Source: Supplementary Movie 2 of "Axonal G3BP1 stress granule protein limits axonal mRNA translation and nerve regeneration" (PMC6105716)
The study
The authors ask whether G3BP1, a stress granule protein found in the axons of adult rat dorsal root ganglion (DRG) sensory neurons, has a role in the handling of axonal mRNAs and in axon growth.

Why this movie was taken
It is a photobleaching (FRAP) test in axons of cultured DRG neurons. Both panels show a membrane-anchored (myristoylated) GFP whose mRNA carries the 5' and 3' untranslated regions of Importin β1. The anchor limits diffusion, so GFP returning after bleaching is used as a readout of local protein synthesis. Left: neuron co-expressing BFP (control). Right: neuron co-expressing G3BP1-BFP. Only GFP intensity is shown, in false colour (0-255, dark blue low, through yellow and red to white high). Dashed boxes mark the bleached regions. Frames before 0 s are pre-bleach; the post-bleach sequence begins at 0 s, with images every 30 s for 15 min. Printed clock: -30 to 900 s. Scale bars 10 µm.

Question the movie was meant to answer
How does the reporter signal in the boxed axon region behave over time after bleaching, and does it differ between the two conditions?

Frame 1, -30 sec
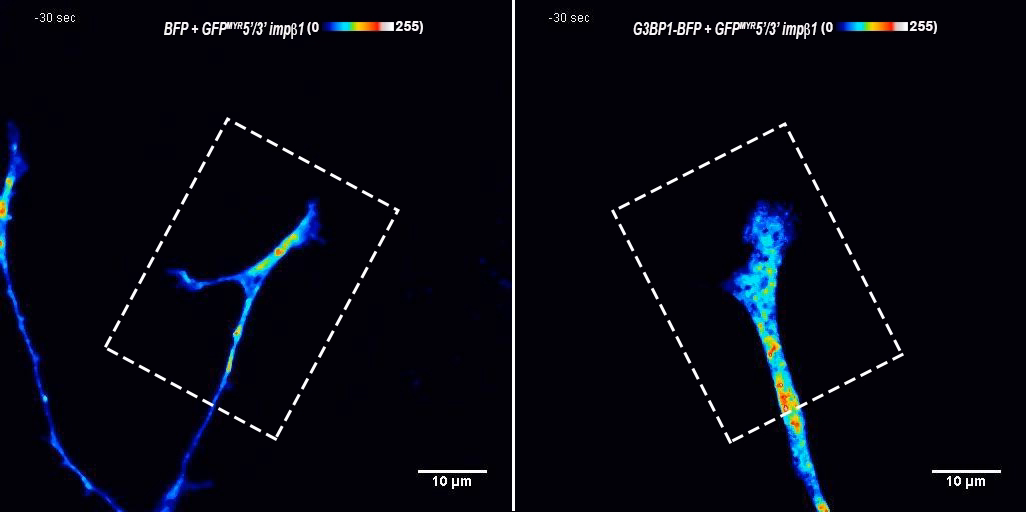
These are the distal ends of sensory axons, far enough from the cell body that some proteins are made on site from transported mRNAs. Importin β1 mRNA is one of these: in other work its 3' UTR carries it into DRG axons, and local translation after injury supports retrograde signalling to the nucleus. Here its UTRs are attached to GFP, and the myristoyl anchor holds new protein at membranes near where it is made. G3BP1 binds RNA and can condense with mRNAs into granules, so extra G3BP1 might keep this transcript from ribosomes. Bleaching will erase the existing GFP and leave the mRNA, so later recovery should mainly report new synthesis, plus any GFP that diffuses or is transported in from the shaft.

Both axons are still unbleached and carry reporter to their tips. The control axon forks into two short terminal branches, with GFP concentrated in the thicker one. The G3BP1 axon is wider and ends in a broad, growth-cone-like tip; its GFP is densest in patches along the shaft and sparser at the tip, with small gaps that are probably organelles excluding the reporter. This standing pool reflects past synthesis and delivery, so it does not reveal current translation rates. G3BP1 granules cannot be seen, because BFP is not shown.

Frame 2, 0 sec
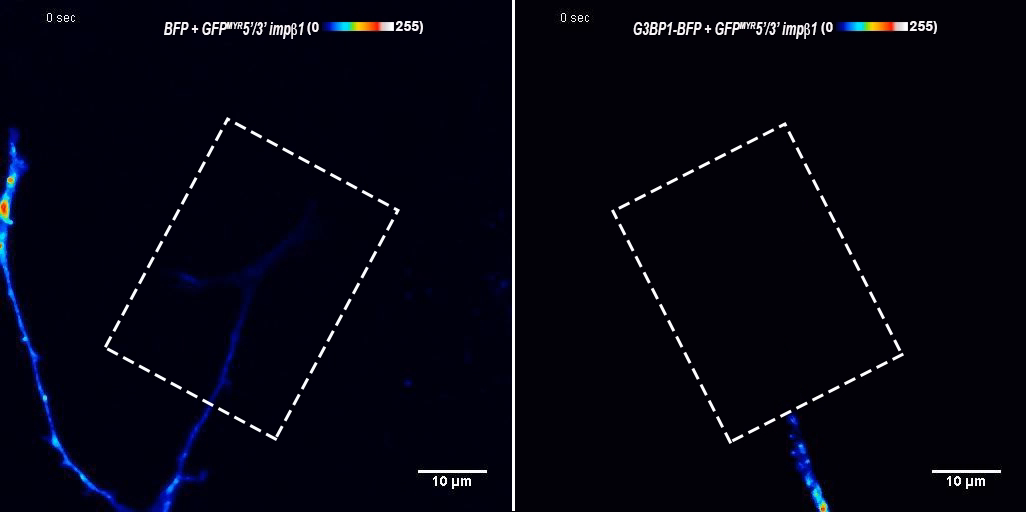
The bleach has destroyed most of the fluorescent GFP in both terminals, resetting the readout while probably leaving the mRNA and ribosomes working. The control axon keeps a faint trace of reporter in its shaft and both branches, which still have their forked shape. This is most likely GFP that escaped bleaching, though some could have entered or matured during the bleach. The G3BP1 axon has no detectable reporter inside the box. The two axons therefore start from different floors, and each recovery must be judged against its own 0 s level.

The G3BP1 shaft also lost GFP outside the box, most strongly near the border, leaving separate spots. Either scattered bleaching light reached it, or mobile GFP passed through the bleached zone; the spots may be GFP on less mobile membranes. This dimmer shaft now has less fluorescent GFP to supply by diffusion, which could itself slow recovery. The unbleached axon beside the control stays bright, so the loss is not a general fall in signal there.

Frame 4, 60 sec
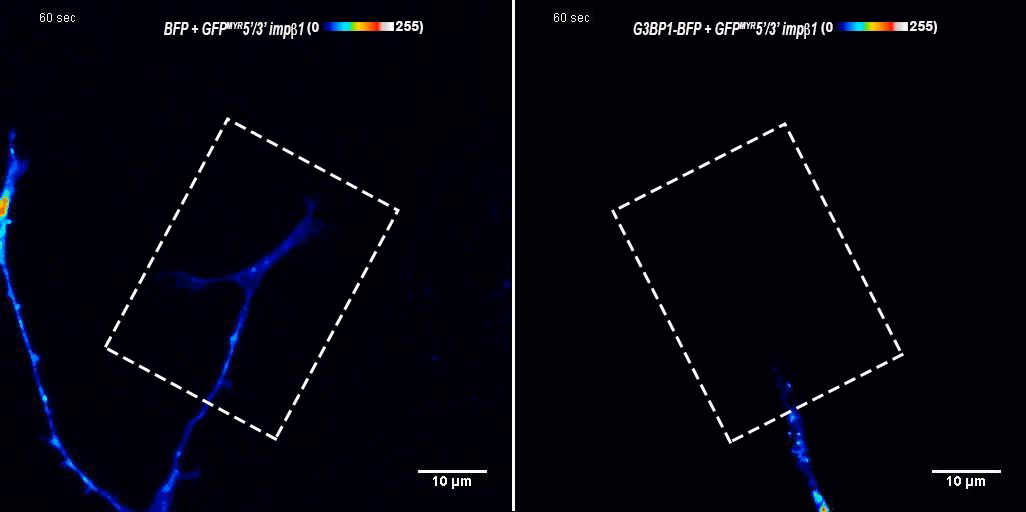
The control axon regains reporter quickly along its whole bleached length, and it is still climbing at 60 s, with the second 30 s adding nearly as much as the first. Its shaft, fork and thicker branch brighten together, with brighter spots at a shaft swelling and at the fork. No front moves up from the border, and the swelling outshines the shaft just outside the box, so slow lateral spread of membrane-anchored GFP from the border does not explain it well. Local synthesis could contribute, but GFP-type proteins usually need several minutes to mature (half-times of roughly 7-14 min for green variants in yeast, PMC8938947). This early rise probably also includes already-made GFP maturing, fast diffusion or vesicle delivery, or GFP recovering from a reversible dark state, a known source of false fast recovery (PMC4169462).

The G3BP1 axon behaves differently: reporter reappears only next to the border, reaching roughly 6 µm inside as faint spots, while the terminal stays dark. That graded advance suggests entry from the shaft by lateral diffusion or transport, with no detectable synthesis at the tip yet. One minute is too early to conclude that translation is suppressed.

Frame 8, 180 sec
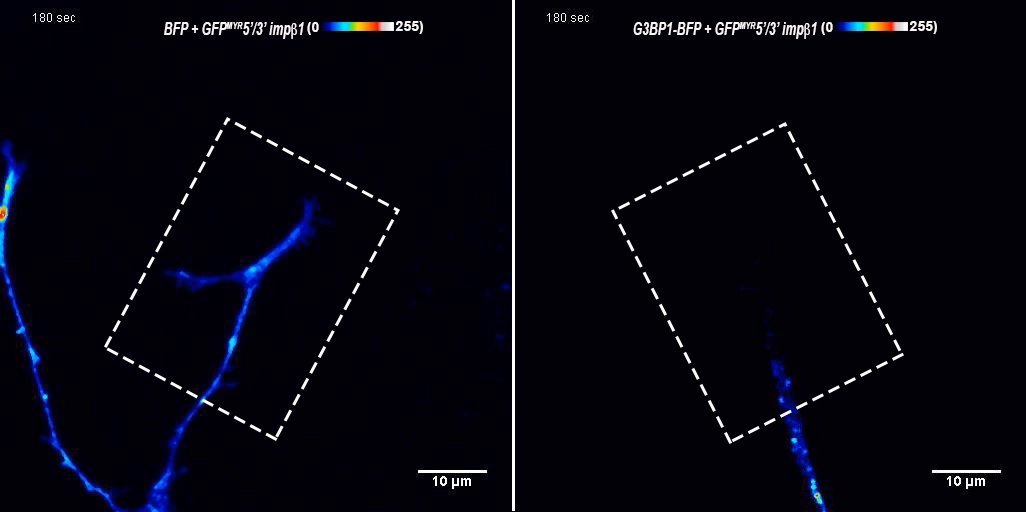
The control axon keeps adding reporter throughout its bleached terminal, now at a steadier pace. The gain is strongest at the fork and in the thicker branch, while the same shaft swelling stays bright. These sites do not travel, so they are probably places where GFP is made, delivered or retained, or simply where more membrane is packed. The neighbouring unbleached axon changes little, so this is not a general rise in signal. Three minutes allows some newly made GFP to mature, but the images cannot separate it from imported GFP.

In the G3BP1 axon, reporter still enters from the shaft: spots fill the first 7-8 µm, and very faint specks now reach about 20 µm inside. That spread over three minutes suits lateral diffusion of a lipid-anchored protein, perhaps with some slow transport. The anchor therefore slows mixing without stopping it, and the control must receive some GFP this way too. The G3BP1 tip remains dark, consistent with little local synthesis but also with its dimmer supply.

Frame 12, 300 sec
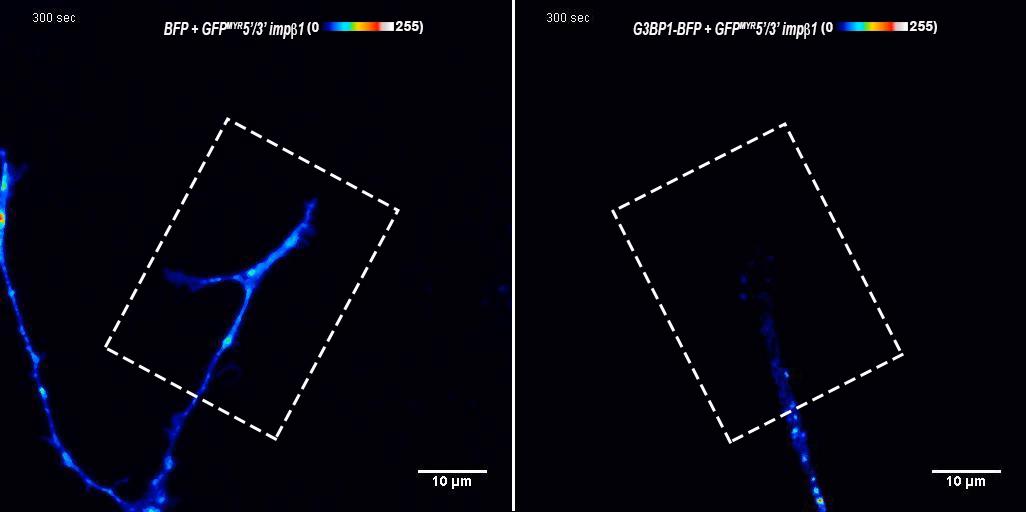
The control terminal keeps accumulating reporter, but slowly now. The gain is clearest in the outer half of the thicker branch, farthest from the shaft supply, where local synthesis is a reasonable candidate, though delivery or membrane crowding would look similar. The shaft swelling peaks around 270 s and then eases, so its latest change is probably local fluctuation. The thin branch reshapes its tip and the shaft extends a fine curved protrusion, so the bleached axon is still motile.

In the G3BP1 axon, continuous dim reporter has advanced from about 7-8 to roughly 17 µm inside the border, still fading toward the tip. That supports the earlier view that lateral diffusion or slow transport from the shaft dominates. From about 270 s, a few faint puncta also persist ahead of this gradient, near the base of the former broad tip and partly off the axon's midline. They could be delivered vesicles, patches just above detection, or a little local synthesis, so translation here looks low but cannot be called absent.

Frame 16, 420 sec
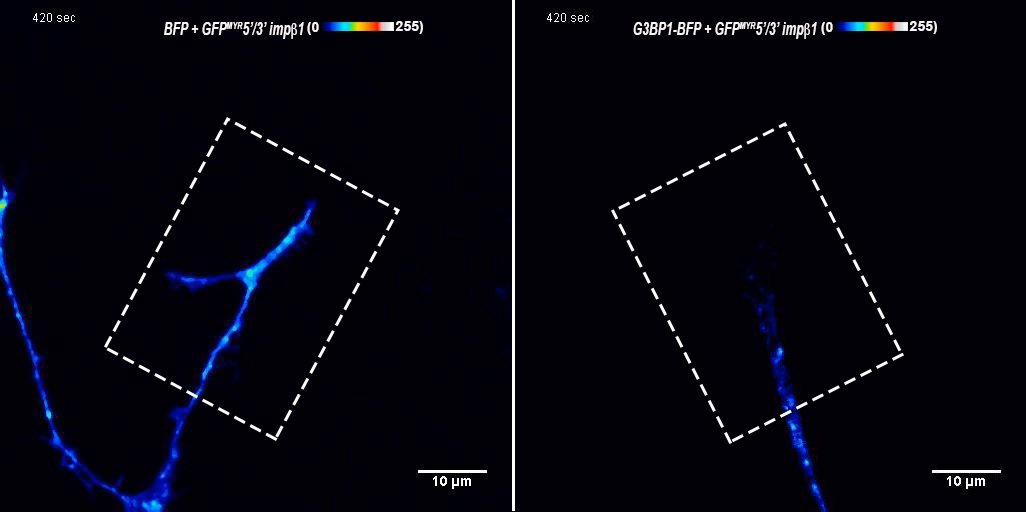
The control axon is now redistributing reporter within its bleached terminal more than adding to it. The bright shaft swelling holds until about 330 s, then spreads into several smaller spots reaching back toward the border. I called such sites stationary, but this one disperses, so it was probably a movable cluster of vesicles or a membrane bulge rather than a fixed site of synthesis. The fork and thicker branch keep their GFP, with the fork slightly fuller; local synthesis there remains possible, but import is not excluded. The neighbouring axon also shifts its spots and draws back its end, making it a weaker intensity reference.

The G3BP1 axon fills in behind its earlier front: a brighter spot appears about 8 µm inside, and faint specks still reach the base of the former tip. Meanwhile its shaft outside the box dims, consistent with resident GFP spreading inward, though imaging bleach or focus could contribute. Its distal recovery remains very low.

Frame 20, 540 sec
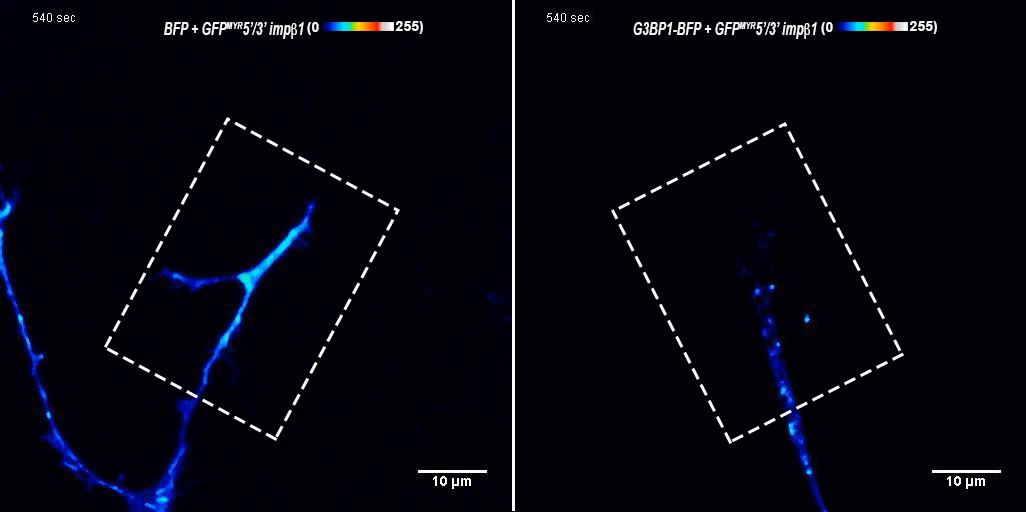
The control terminal is again gaining reporter, mainly at its far end. The fork and thicker branch brighten until about 510 s, and by 540 s the fork has eased slightly while the branch is more evenly filled. Meanwhile the stretch of shaft just inside the border dims and its bright spots give way to a fuller mid-shaft. Some of the distal gain may therefore be GFP moving outward along the axon, on vesicles or in the membrane. The terminal now outshines the shaft feeding it, which suits local synthesis plus retention, but the thicker branch also holds more membrane.

The G3BP1 axon keeps filling slowly from its shaft side. Its middle stretch brightens and the first faint GFP appears in the outermost tip, beyond 25 µm, yet the whole box holds only about a tenth of its pre-bleach signal, against roughly 70% in the control. Two brighter puncta appear about 18 µm inside the border from 510 s. They outshine the axon behind them, so diffusion alone does not explain them; vesicle delivery or a little residual translation could. A spot about 6 µm beside the axon appears only at 540 s and should not count as recovery.

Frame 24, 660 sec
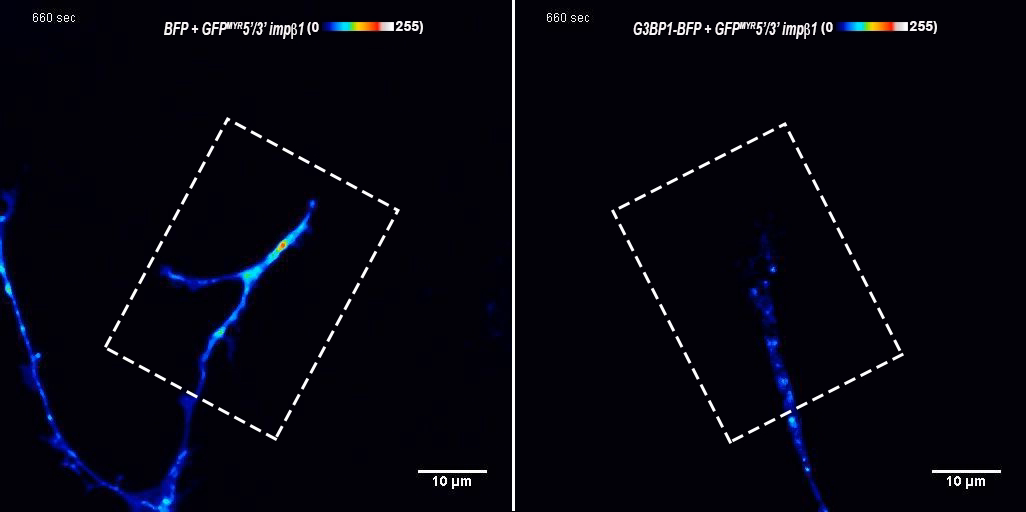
The control terminal is now concentrating reporter into bright packets. GFP at the fork builds to a peak around 600 s, then eases as a brighter spot, the most intense inside the box since the bleach, forms about 5 µm out along the thicker branch at 630 s and lies 1-2 µm farther by 660 s. This suits vesicles or clustered membrane drifting outward at roughly 0.04 µm/s, far slower than fast axonal transport. The place it reaches was already a brighter patch at 510-570 s, so local build-up is equally possible. A bright spot in the neighbouring unbleached axon seems to shift several micrometres too, so packets can probably move without bleaching. A local peak therefore does not mark a translation site. The terminal still outshines its dim feeding shaft, which remains compatible with synthesis plus retention.

The G3BP1 axon gains little in total but its reporter keeps spreading outward. The stretch 20-25 µm inside the border roughly doubles between 540 and 660 s, while the stretch nearest the border has stopped gaining and the shaft outside dims. That pattern suits GFP already in the shaft moving toward the tip more than synthesis there, though it does not rule synthesis out. Its puncta 18-20 µm inside fluctuate. The spot beside this axon vanished by 570 s, confirming it was not recovery.

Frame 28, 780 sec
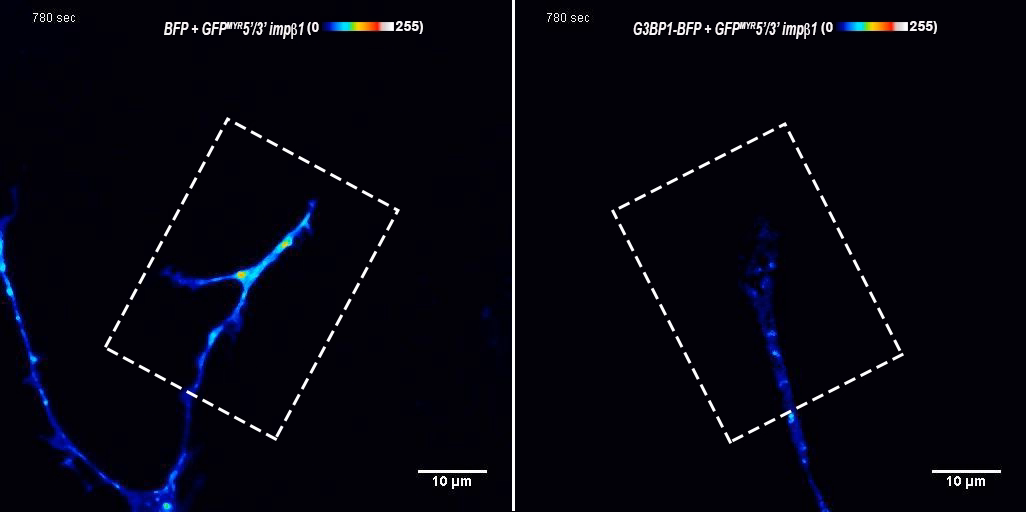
The control terminal has moved from net recovery to reshuffling the reporter it holds. The packet in the thicker branch drifts about a micrometre farther out by 690 s, spreads into two dimmer spots by 720 s, re-forms about 2 µm nearer the fork at 750 s, and is back near its outer site at 780 s. That makes simple one-way travel less likely: vesicles or membrane probably cluster, disperse and move both ways within a few micrometres. A second packet builds at the fork, at the base of the thin branch, from 750 s, while that branch's tip and the shaft swelling dim. The terminal still outshines its feeding shaft, so retention is clear, but continued synthesis cannot be separated from redistribution.

The G3BP1 axon's total barely rises, yet its reporter goes on shifting toward the tip. The outermost 20-30 µm gains further and the former tip now shows a faint continuous outline instead of scattered specks, while the stretch nearest the border loses some GFP. The puncta around 18-20 µm inside dim at 690 s and return. This slow distal filling looks mainly like inward spread from a shaft that is itself running low. A little local synthesis could hide within it, so translation here looks low but cannot be called absent.

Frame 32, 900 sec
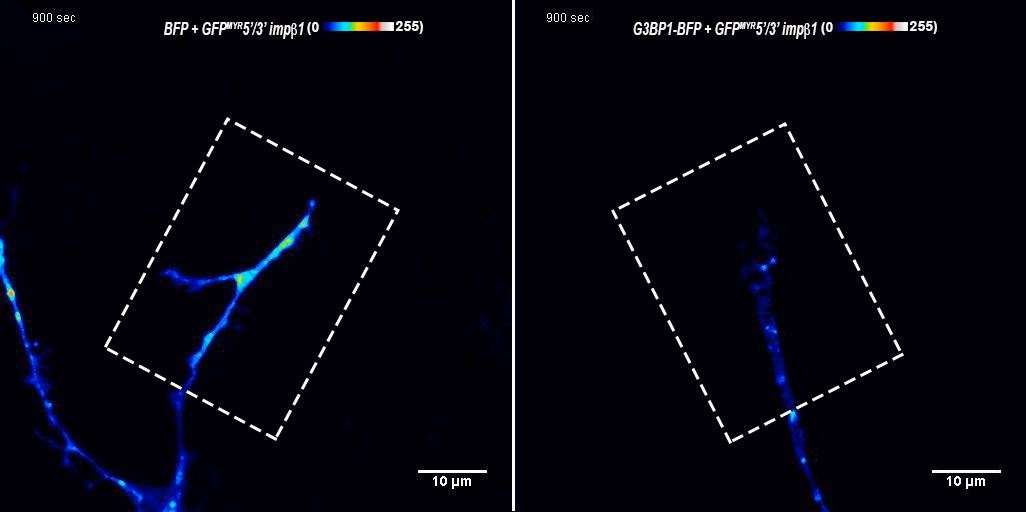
The control terminal ends the sequence holding the GFP it regained, roughly 70% of its pre-bleach signal, and its brightest sites still trade intensity. The fork fades by 840 s as the thicker branch peaks, then brightens again at 870 s as that branch eases. The unbleached neighbour also builds bright packets, supporting clustering rather than bursts of synthesis. GFP becomes fuller in the shaft just inside the border and near the thicker branch's tip, while the feeding shaft stays dim. The bleached shaft also straightens its bend, probably under tension or by shifting its adhesions, so some local brightening may be membrane rearrangement.

The G3BP1 axon holds only about 13% of its pre-bleach signal, now spread almost evenly along its first 25 µm with the outermost tip lower; its puncta 20-22 µm inside flicker. Over 15 minutes the control refills its whole terminal from the start, while the G3BP1 axon fills slowly from its shaft outward and remains dim throughout. That fits G3BP1 limiting translation of this reporter, but one axon each, unequal starting floors and supply, and no translation-inhibitor control here leave reduced delivery possible.

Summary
Sensory axons translate some transported mRNAs locally. Here, membrane-anchored GFP carrying Importin β1 UTRs reports new synthesis, plus any older GFP that spreads or is carried in. Before bleaching, both axons hold reporter to their tips. At 0 s, the control terminal keeps a faint trace, while the G3BP1 axon has no detectable reporter inside the box and loses GFP from the adjoining shaft.

The control axon brightens along its whole bleached length from the first 30 s, reaching roughly 40% of its pre-bleach signal by 60 s and 60% by 300 s. It levels off near 70% from about 540 s, then mainly reshuffles GFP between fork, thicker branch and shaft. Its terminal outshines its feeding shaft, showing retention and possibly synthesis.

The G3BP1 axon refills from the border: about 6 µm by 60 s and about 17 µm by 300 s, with faint puncta farther out. Its total nearly levels off at 12-13% of pre-bleach from about 660 s, but GFP keeps spreading outward while the shaft dims, until it is almost evenly faint to about 25 µm. This suits inward diffusion or transport, with little detectable synthesis at the tip.

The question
The movie answers partly. The difference in recovery is clear: at 900 s the control terminal holds roughly 70% of its pre-bleach signal, with local peaks near pre-bleach brightness on the way, whereas the G3BP1 axon holds about 13%. This fits G3BP1 limiting axonal translation of the reporter, and in other work disassembling G3BP1 granules raises axonal protein synthesis (PMC11892601). The cause here is less certain. The axons differ in width, residual signal at 0 s and shaft supply, and only one of each is shown. The control's first rise is faster than GFP usually matures, and later packets move. In the paper's companion movies with other transcripts, anchored reporter also returns along 20 µm or more within about a minute, even in G3BP1 axons, so early recovery there probably includes much pre-made protein. Replicates normalised to the pre-bleach and 0 s levels, with a translation inhibitor, would separate synthesis from delivery.

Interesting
First, reporter clusters and disperses at the control fork and thicker branch (600-900 s), and the unbleached neighbour also forms bright packets. Vesicle or membrane clustering is likely, translation bursts less so. Faster imaging with a membrane dye and a vesicle marker, with and without translation inhibitor, would test this.

Second, the control axon and its neighbour converge outside the box, and the neighbour's end draws back by about 10 µm by 540 s while the bleached terminal persists. They may be sister branches sharing reporter and competing for growth; this is a guess, since crossing axons would look similar. Tracing single labelled neurons, then bleaching one branch, would test it.

Third, puncta 18-22 µm inside the G3BP1 axon outshine the axon behind them from 510 s. I am fairly sure they persist as a group, but not what they are: delivered vesicles or residual translation sites. Imaging G3BP1-BFP, reporter mRNA and nascent peptide together would distinguish these.

